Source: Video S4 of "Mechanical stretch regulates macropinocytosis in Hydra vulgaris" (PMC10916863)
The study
The authors image fluid uptake by macropinocytosis in the outer epithelium (ectoderm) of Hydra, and test whether tissue stretch, stretch-activated channels and calcium affect it.

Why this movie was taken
To follow calcium during drug treatment and during stretch. Ectodermal cells express the calcium reporter GCaMP6s (brighter when calcium rises), shown in the inferno colour scale (dark purple low, yellow high). Epifluorescence, fixed focal plane, a frame every 5–30 s. Part A: body columns, head and foot removed, threaded on nylon line; DMSO control (top-left), Jedi1 200 µM (top-right), Jedi2 200 µM (bottom-left; Jedi1/2 are Piezo1 activators), ionomycin 10 µM (bottom-right; calcium ionophore); clock relative to drug addition. Part B: a hollow regenerating spheroid inflated with medium through a microneedle, later withdrawn; "INFLATE" marks inflation; clock (hh:mm:ss) from inflation start, last frame 00:41:30. Scale not stated.

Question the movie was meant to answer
Does ectodermal calcium signal change with each drug, and with inflation and needle removal, and if so when, where and for how long?

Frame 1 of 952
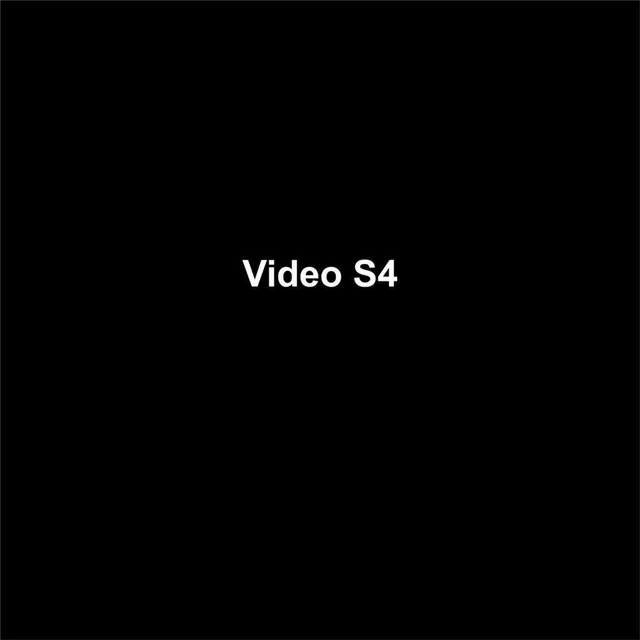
The system is the ectoderm of Hydra, the outer of two epithelial layers that enclose a fluid-filled gut cavity. Its cells are epitheliomuscular: each forms part of the barrier to fresh water and also carries contractile processes along the body axis at its base. In other work, gap junctions couple these cells, so a calcium rise can spread through the sheet and accompany contraction. The same cells take up outside fluid by macropinocytosis, engulfing it with actin-driven folds of apical membrane.

Stretch could reach that machinery through calcium. If stretch-activated channels such as Piezo1 open, calcium should enter and GCaMP6s should brighten. Part A tests this chemically on body columns, with Jedi1 and Jedi2 to favour Piezo1 opening, ionomycin to carry calcium across membranes without any channel, and DMSO as the control. Part B tests it mechanically by inflating a hollow regenerating spheroid and then withdrawing the needle. Spontaneous contraction pulses and wounding by the needle could also raise calcium, so timing and location will matter.

No tissue is visible yet, only the title card, so the resting calcium level, and any spontaneous activity before treatment, remain unknown.

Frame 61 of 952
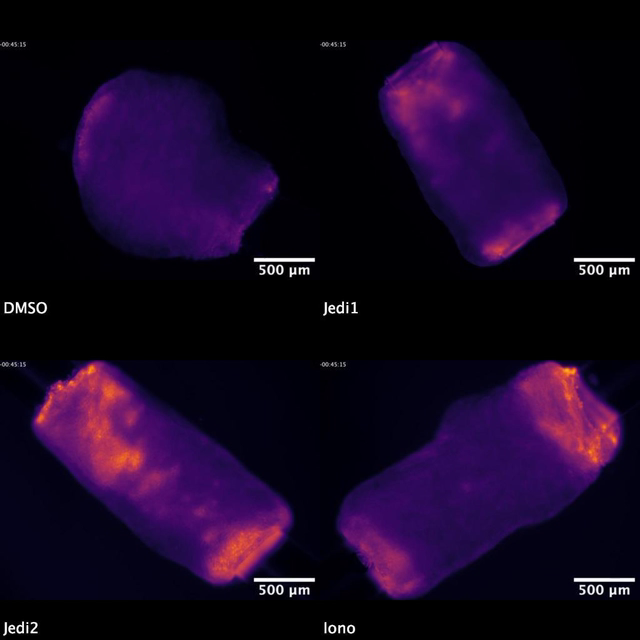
The four body columns are still untreated, 45 minutes before drug addition, and their ectoderm already holds calcium unevenly. GCaMP6s is brightest at the cut ends, strongly so in the columns destined for Jedi2 and ionomycin, and fainter along the middle. This fits a wound response: cutting tears membranes and lets calcium in, and in other epithelia damaged cells also signal to their neighbours. Tissue bunched or curling at the ends, where more fluorescent cells overlap in epifluorescence, could add to the signal.

In the Jedi2 column, bright patches also reach well away from one cut, with a ragged edge against quiet tissue. These are probably groups of cells sharing a calcium rise through gap junctions, though one time point cannot separate a passing event from a lasting one.

The future DMSO column is bent and dimmest overall. Because the starting levels differ, each column is best compared with its own baseline.

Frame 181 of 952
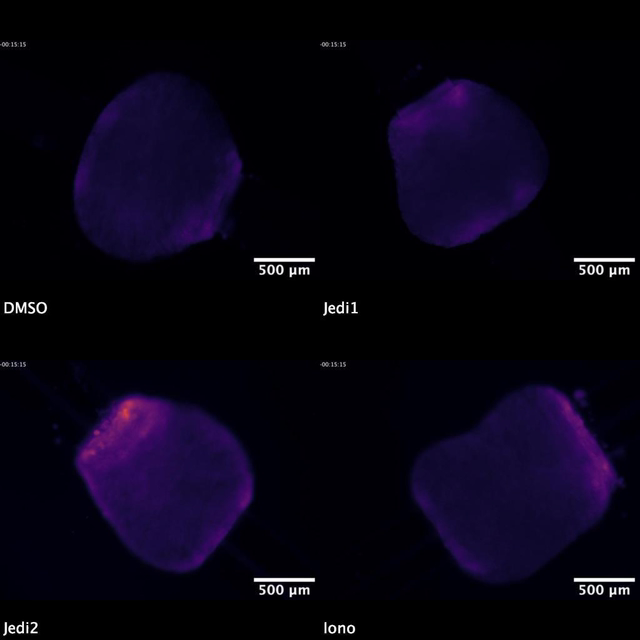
The ectoderm is settling after surgery, still without drug. Over 30 minutes GCaMP6s falls in all four columns, leaving the mid-body dark and the cut ends only modestly bright, strongest at one end of the Jedi2 column. Injured cells are probably resealing and pumping calcium out. Photobleaching may add to the overall dimming, but not to the transient regional flares.

These flares answer the earlier question: the patches were passing events, and none of the first ones is special to one column. Around −42 to −38 minutes, broad bands light up at both ends of the Jedi2 column, a band fills one end of the future Jedi1 column, and a patch beside the bend of the future DMSO column flares. The Jedi2 far band is gone by −35; a smaller flare returns beside its other cut at about −20. Coordinated bands of many cells fit gap-junction coupling.

The columns also shorten and round up, gradually rather than in one twitch. Epitheliomuscular tension and drawing-in of the cut edges around the line probably drive this. Since even the future control flares without drug, a drug response must be larger, wider or longer-lasting to count.

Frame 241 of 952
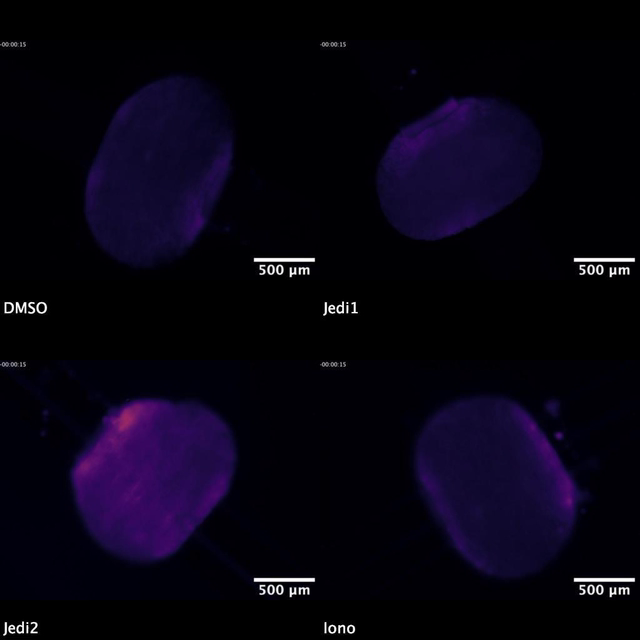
The ectoderm reaches the moment of drug addition in two states. Three columns are quiet: in the future DMSO and Jedi1 columns GCaMP6s stays low apart from faint cut ends, and the ionomycin column brightens only slightly and briefly at about −8 to −5 minutes.

The future Jedi2 column is spontaneously active. Calcium rises near the far cut at about −13 to −10 minutes, then beside the near cut at about −8, and by −5 minutes is raised across most of the visible column. It has fallen by −3 minutes and is up again across the mid-body at −15 seconds. Activity can therefore involve nearly the whole sheet without drug, probably through gap junctions, perhaps driven by lingering wound excitability. Any early rise with Jedi2 must be judged against this moving baseline.

All columns become smoother ovals, short along the line and broad across it, even the calcium-quiet ones. Sustained muscle tone and closing cut edges probably contribute, without needing large calcium flares.

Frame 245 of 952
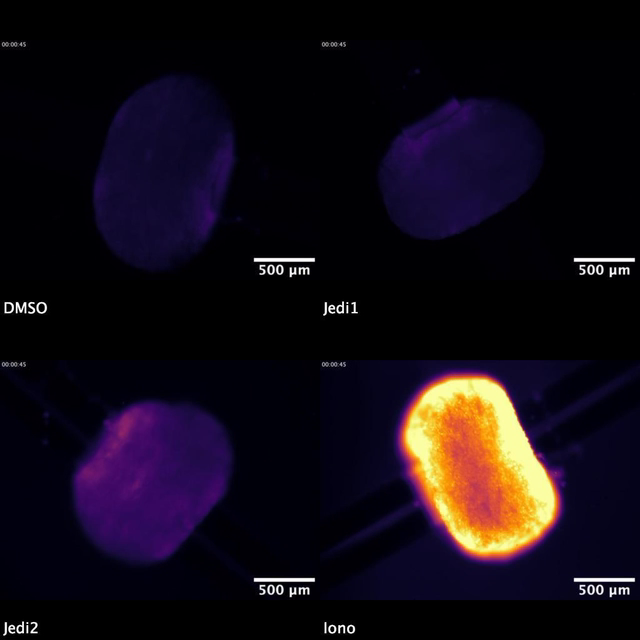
Ionomycin floods the ectoderm with calcium almost at once. GCaMP6s goes from near baseline at −15 seconds to very bright across the whole visible column by +15 seconds, far above any spontaneous flare. The ionophore carries calcium across membranes in every cell it reaches, probably including internal stores, so the rise need not pass from neighbour to neighbour. The curved margins are saturated, perhaps partly because more tissue is seen edge-on there. The centre dims somewhat by +45 seconds, so pumps may already be removing calcium, though a change in shape or focus could contribute.

The tissue also contracts. By +15 seconds the column is pinched shorter along the line, as expected if calcium activates the longitudinal muscle processes, and it partly rounds out by +45 seconds.

The DMSO column stays dark, so adding solution alone does not trigger a flare. Jedi1 is equally quiet, while the Jedi2 column's pre-existing flare simply carries on, if anything slightly stronger. Neither gives a sign of abrupt Piezo1-type calcium entry so far.

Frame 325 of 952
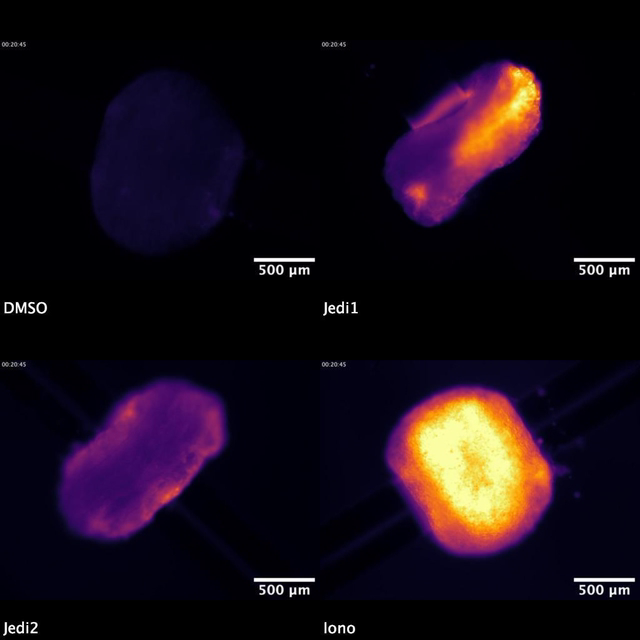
Both Piezo1 activators now excite the ectoderm, but after minutes and in episodes. With Jedi1, GCaMP6s rises faintly by 3:45 and is strong by 4:45, in patches in the mid-body and toward the far cut. It stays high until about 10:00, falls almost to baseline by 17:45, then a stronger flare fills much of one flank at 20:45. The Jedi2 column first goes quiet, then lights up along both cut edges at about 9:15. The flare runs inward in patches and fills nearly the whole column, saturated in many places, at 11:45–12:45, far above its pre-drug activity, before fading back toward the cut edges.

Slow drug access, or channels that only gradually tip coupled cells past an excitation threshold, could explain the delay and patchiness; the start at the cuts favours easier entry there for Jedi2. Flaring columns draw in along the line, and Jedi1 tissue rounds out when calcium falls, so muscle contraction probably follows calcium; bunching may add some brightness. DMSO stays dark and oval, supporting a drug effect, though each condition is one column.

Ionomycin keeps calcium high throughout, with a partial dip around 12:00 that recovers. Its centre is now brightest, so the early central dimming was not lasting calcium clearance; shape and focus probably shift the pattern.

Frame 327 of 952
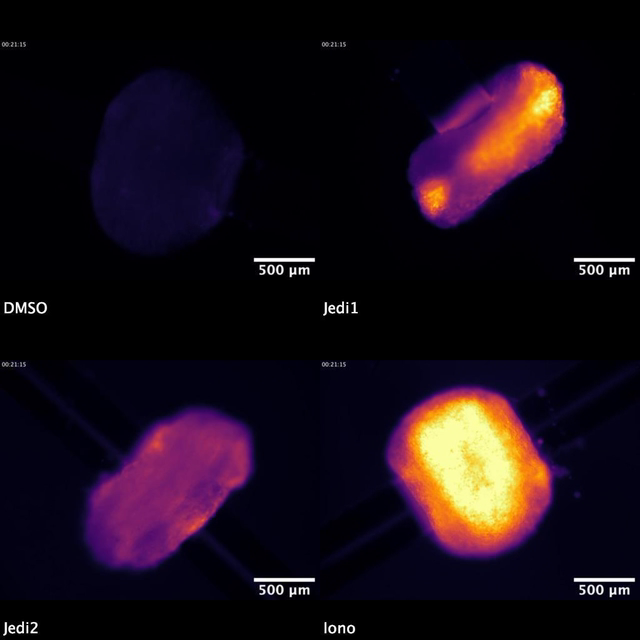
The Jedi-treated ectoderm stays active in separate regions, and over these 30 seconds those regions change independently. In the Jedi1 column, the broad flare persists but its hottest zone shrinks, while the small patch at the opposite end of the body brightens and widens. Dim tissue still lies between the two, so this is not one wave crossing the sheet. More likely, separate groups of coupled cells cross an excitation threshold at different times, with the newer patch recruiting neighbours gradually.

The Jedi2 column, which had been fading, brightens moderately and diffusely across its mid-body while a few areas stay dark. Its earlier decline was therefore a lull, and its calcium activity recurs. Both columns shift position with little change in shape; at least for Jedi1, debris moves too, so this is probably re-centring, not contraction.

DMSO stays dark and ionomycin stays high, which keeps the contrast between episodic activation and sustained calcium loading.

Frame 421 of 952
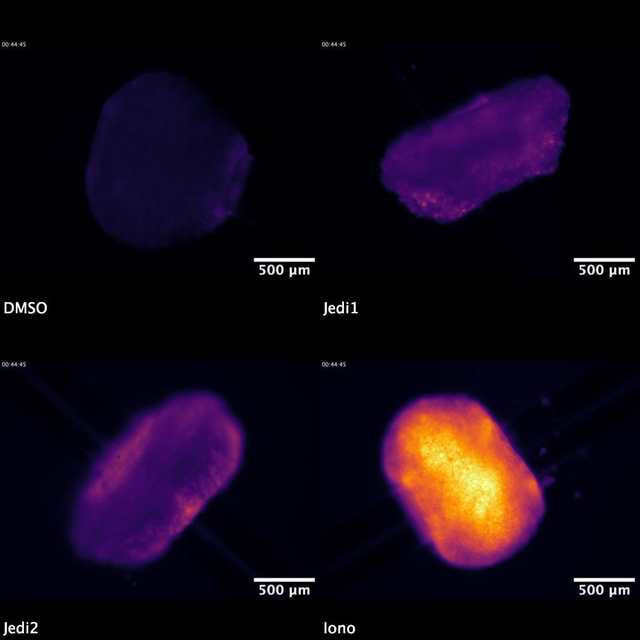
The Jedi-driven flares peak and then give way to a low, patchy calcium state. In the Jedi1 column, the two active regions spread toward each other and calcium is high across most of the column at 21:45. The large flare then fades, the newer patch lasts longest, and by 24:15 little remains, so the excited cells clear calcium within about two and a half minutes. No comparable flare returns. The Jedi2 column also falls by 25:15 and reaches a low near 36:00, but flares again moderately at about 38:30, brightest at one cut edge. Channel desensitisation, drug loss or refractory tissue could each weaken the episodes.

What persists is different in texture. Along the far cut of the Jedi1 column, fine bright specks accumulate from about 28:45 as that margin becomes ragged and splays outward; the Jedi2 column shows a weaker version by 44:45. These may be single stressed or loosening cells that no longer share calcium with their neighbours.

Ionomycin-treated tissue stays far above baseline, but its saturated core shrinks overall from about 26:00. Calcium extrusion, bleaching or reporter leaking from damaged cells could explain this. DMSO stays dark, apart from slight brightening at one cut.

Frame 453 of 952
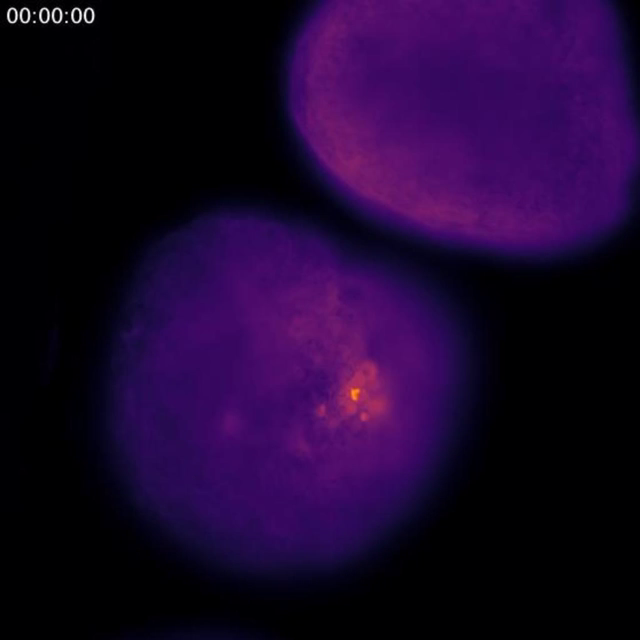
The system is now a different tissue: hollow spheroids of regenerating Hydra, with the ectoderm as their outer wall. The centrally placed spheroid is probably the one to be inflated. At clock zero most of its ectoderm holds low, fairly even calcium, so the sheet is not in a general flare just before stretch.

The exception is a small cluster on the face toward the viewer, where a few rounded cells or fragments have raised GCaMP6s around one very bright point, with a faint, grainy extension into the nearby tissue. Because the signal stays local, these are probably damaged or loosening cells, perhaps at a healing seam or the needle puncture; no needle is clearly visible to decide. This spot must be discounted when judging a stretch response.

A neighbouring spheroid is also dim, with a slightly brighter rim that may simply be wall seen edge-on. If left uninflated, it offers a useful reference for spontaneous calcium activity and bleaching. Display settings may differ from part A, so brightness is best compared only within this part.

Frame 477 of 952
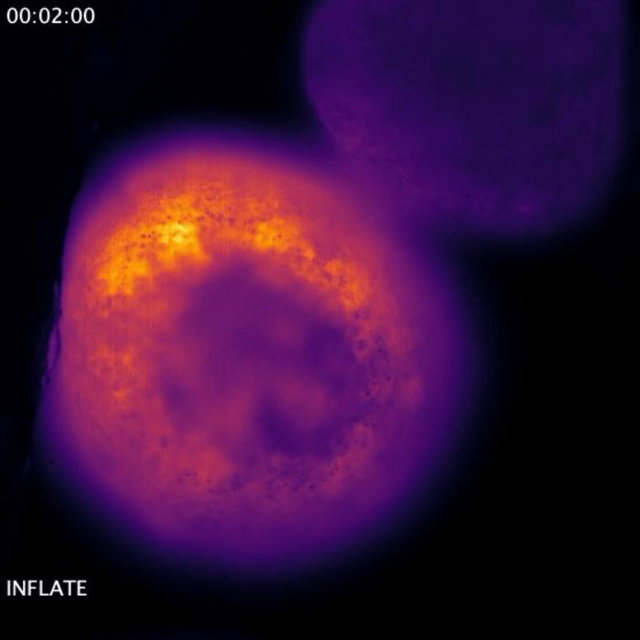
Inflation is accompanied by a calcium rise in the stretched ectoderm. GCaMP6s first brightens in a small patch at 0:10, forms a broad arc by 0:40, then climbs steadily and extends around the flank until 2:00, with the opposite side weaker and later. The spheroid's outline grows by roughly half over the same period, mostly toward the brightest side.

The order matters. The first patch appears before the inflation mark, which comes on at 0:20, and while the outline is only about 2% larger but the spheroid is already being displaced. Needle pressure or puncture could therefore have started it, whereas the broad arc develops during clear enlargement and fits stretch better. The patch lies away from the damaged cluster, which fades and blurs, so simple spread from that spot is unlikely. Stretch-activated channels probably admit calcium, with gap junctions sharing it. Stretch should thin the sheet and dilute its reporter, and the neighbouring spheroid dims early and stays dim, so brighter illumination cannot explain the rise.

The face toward the viewer stays comparatively dark inside a widening border, though it brightens slightly later. It may be bulging out of focus, or be a thin or poorly covered healing region that stretch opens wider.

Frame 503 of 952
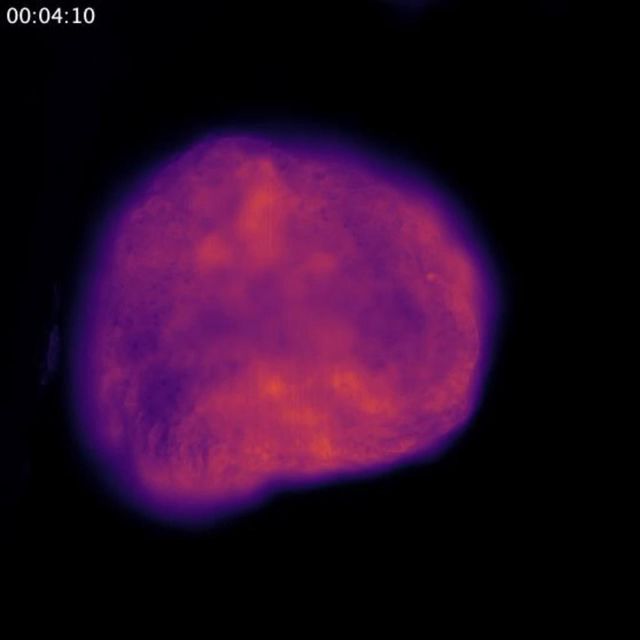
The stretched ectoderm switches from a graded, regional calcium rise to explosive activity of the whole sheet. Between 2:00 and 2:30 GCaMP6s saturates nearly everywhere while inflation is still marked, and the dark facing patch also brightens with cell-scale texture, weakening the idea that it lacks ectoderm. This probably reflects stretch-driven calcium entry pushing gap-junction-coupled cells past a firing threshold. The neighbouring spheroid stays dim. The spheroid also flattens abruptly between 2:20 and 2:40, losing about a quarter of its outline, beginning before the mark goes. Calcium-triggered contraction, with fluid escaping, would explain this.

The mark is gone at 2:40. Ten seconds later the neighbour has left the view and the spheroid has jumped, turned and regained height. This is the likeliest moment of needle withdrawal, though the needle itself cannot be seen. GCaMP6s is by then moderate nearly everywhere. That drop is faster than the tissue's later clearing, so a newly exposed face or a break in recording may contribute.

A second burst follows at once. One sharply bounded flank patch is saturated at 2:50, is much larger at 3:00 and covers nearly the whole sheet by 3:10, as expected of calcium spreading between coupled cells. Withdrawal or a torn puncture probably started it. Saturation lasts until 3:30, then GCaMP6s falls to a moderate, patchy level at 4:10, as pumps presumably clear it.

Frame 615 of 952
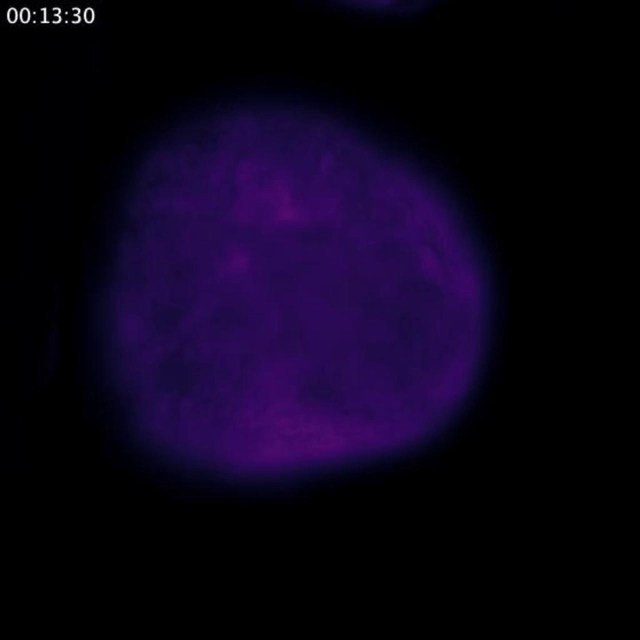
The ectoderm clears its sheet-wide calcium and returns to a low state, leaving only local activity. Most of the remaining GCaMP6s drop comes between 4:10 and 5:00. The flank margin, perhaps partly because its wall is seen edge-on, dims more slowly. Pumps are probably restoring resting calcium once entry slows, with some bleaching possible late on.

One patch behaves differently. A streak that is still raised at 5:40 grows into a strong, roughly ring-shaped flare with a diffuse tail, widest at about 7:40. It contracts to a hot core by 9:00 and has lost its glow by about 10:40. It stays confined while the surrounding cells are quiet, so it looks more like a local wound or closing puncture than a new stretch response, though no needle marks the site. Small spots near another flank come and go, probably single cells or small groups.

The spheroid loses its notch and angular corners and rounds up. From 5:40 to 13:20 its outline also shrinks slowly, by about an eighth. Some cavity fluid may leak out, so easing stretch could help calcium stay low, but calcium had already fallen before most of this shrinkage. That suggests channel adaptation or relaxed wall tension as well.

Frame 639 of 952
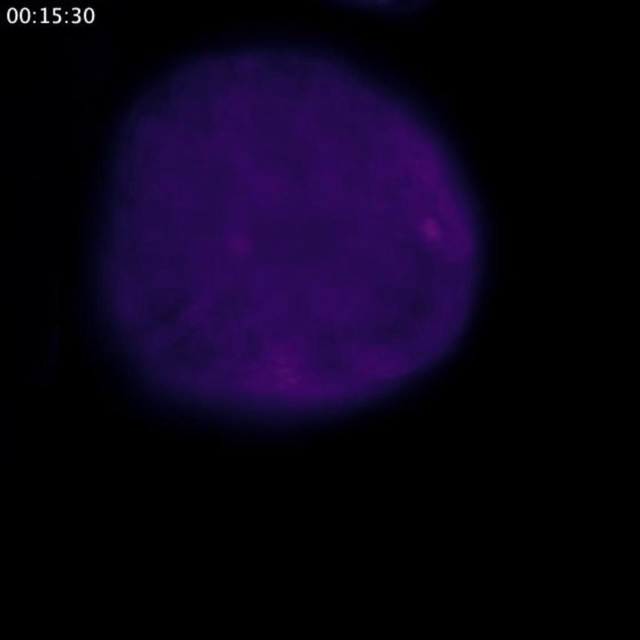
The ectoderm fires a brief, sheet-wide calcium pulse from its resting state. GCaMP6s rises modestly almost everywhere between 13:30 and 13:40, most along one flattened margin, and has largely fallen by 14:30. This is far weaker and shorter than the inflation bursts. The near-synchronous rise suits gap-junction-coupled cells firing together, then quickly clearing calcium.

The spheroid also shifts along the wall beside it over about 30 seconds, and its lower margin flattens and indents, deepest after the calcium peak, then rounds out as calcium falls. The outline widens by about a tenth while its height hardly changes, and then recovers. Muscle contraction followed by relaxation would explain this, as in a spontaneous pulse. A mechanical disturbance could instead move the tissue and trigger the calcium, but the sliver of another spheroid still in view stays put and dim, arguing against stage movement or brighter illumination. The outline returns to its starting size, so no major fluid loss is evident.

Afterwards one small spot near a flank peaks at about 14:50 and lingers, probably a single cell or small group acting independently.

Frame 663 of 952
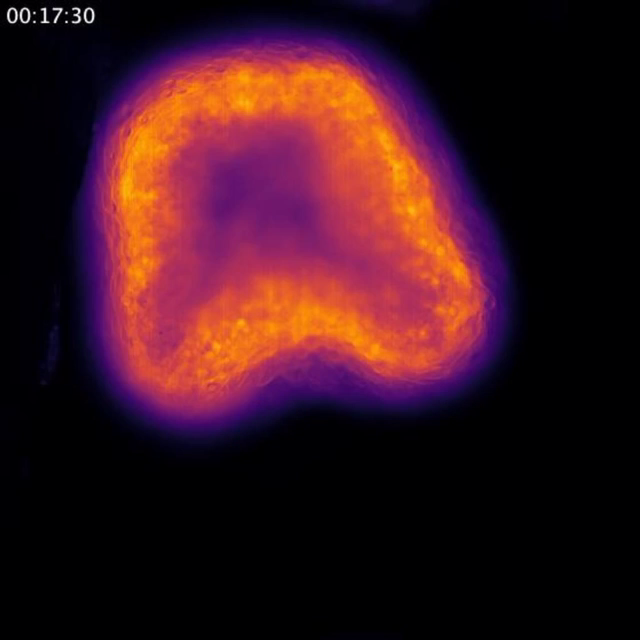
The ectoderm now fires repeated whole-sheet calcium pulses, each coupled to contraction. GCaMP6s starts up at 15:40, jumps around the whole spheroid by 15:50, is mostly down by 16:10 and is back near resting level by 16:50. It starts up again at 17:20 and jumps more strongly at 17:30. With the weaker pulse at 13:40, that makes three, roughly two minutes apart, each peaking higher than the last.

Both new pulses deform the tissue alike: the lower margin folds inward and one flank juts out. After the first, the fold is still deep at 16:10, when most calcium has gone, and the spheroid then rounds out. Muscle contraction that outlasts calcium fits this, with the fold probably marking the line of strongest pull or a compliant region. Recovery of the outline argues against major fluid loss.

The recurrence favours an intrinsic rhythm, though residual stretch could promote it. In intact polyps, gap-junction-coupled nerve cells near the foot pace contraction bursts (PMC3882753); whether comparable cells or the excitable epithelium itself drive this spheroid is not shown. The lone flank spot persists between pulses, so it neither follows nor obviously triggers them.

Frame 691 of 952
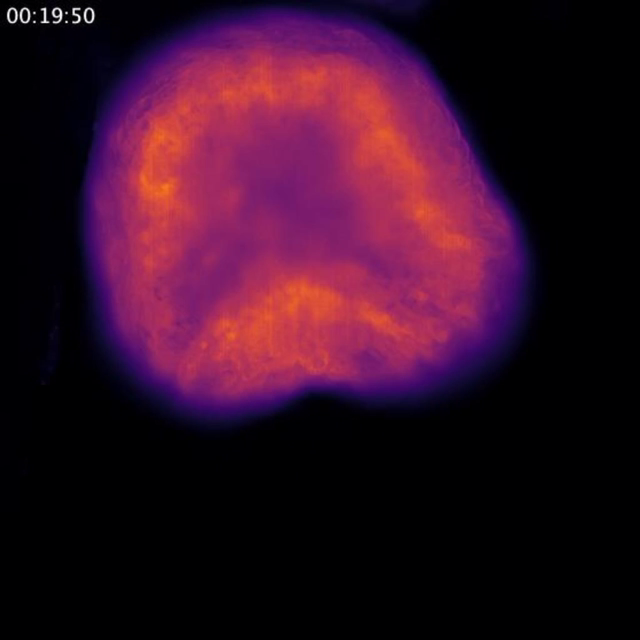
The ectoderm completes one calcium pulse, rests, then fires a fourth. After the 17:30 peak, GCaMP6s is mostly down by 18:00 and close to rest by 18:20, though it levels off slightly above the earlier resting value. A patch along the previously folded lower margin lags, fading only by 19:00, perhaps because those cells clear calcium slowly or because bunched tissue there adds signal. The fold flattens and the spheroid rounds out meanwhile, so contraction again relaxes as calcium falls.

Between 19:10 and 19:20 calcium jumps again across almost the whole sheet, and the lower margin draws in. This keeps the roughly two-minute spacing, strengthening the case for an intrinsic rhythm. Calcium climbs further to 19:40, reaching the same height as at 17:30, so the pulses have stopped growing.

This pulse lasts longer instead. GCaMP6s stays high from 19:20 and is only beginning to fall at 19:50, whereas the 17:30 pulse was clearly falling within 10 seconds. No dip separates two peaks, so cells are probably firing a short, rapid burst or holding calcium entry open. The outline has widened by about a fifth by 19:50 despite a deep lower notch, so shape and calcium are not perfectly in step, perhaps because internal fluid is redistributed toward the opposite side.

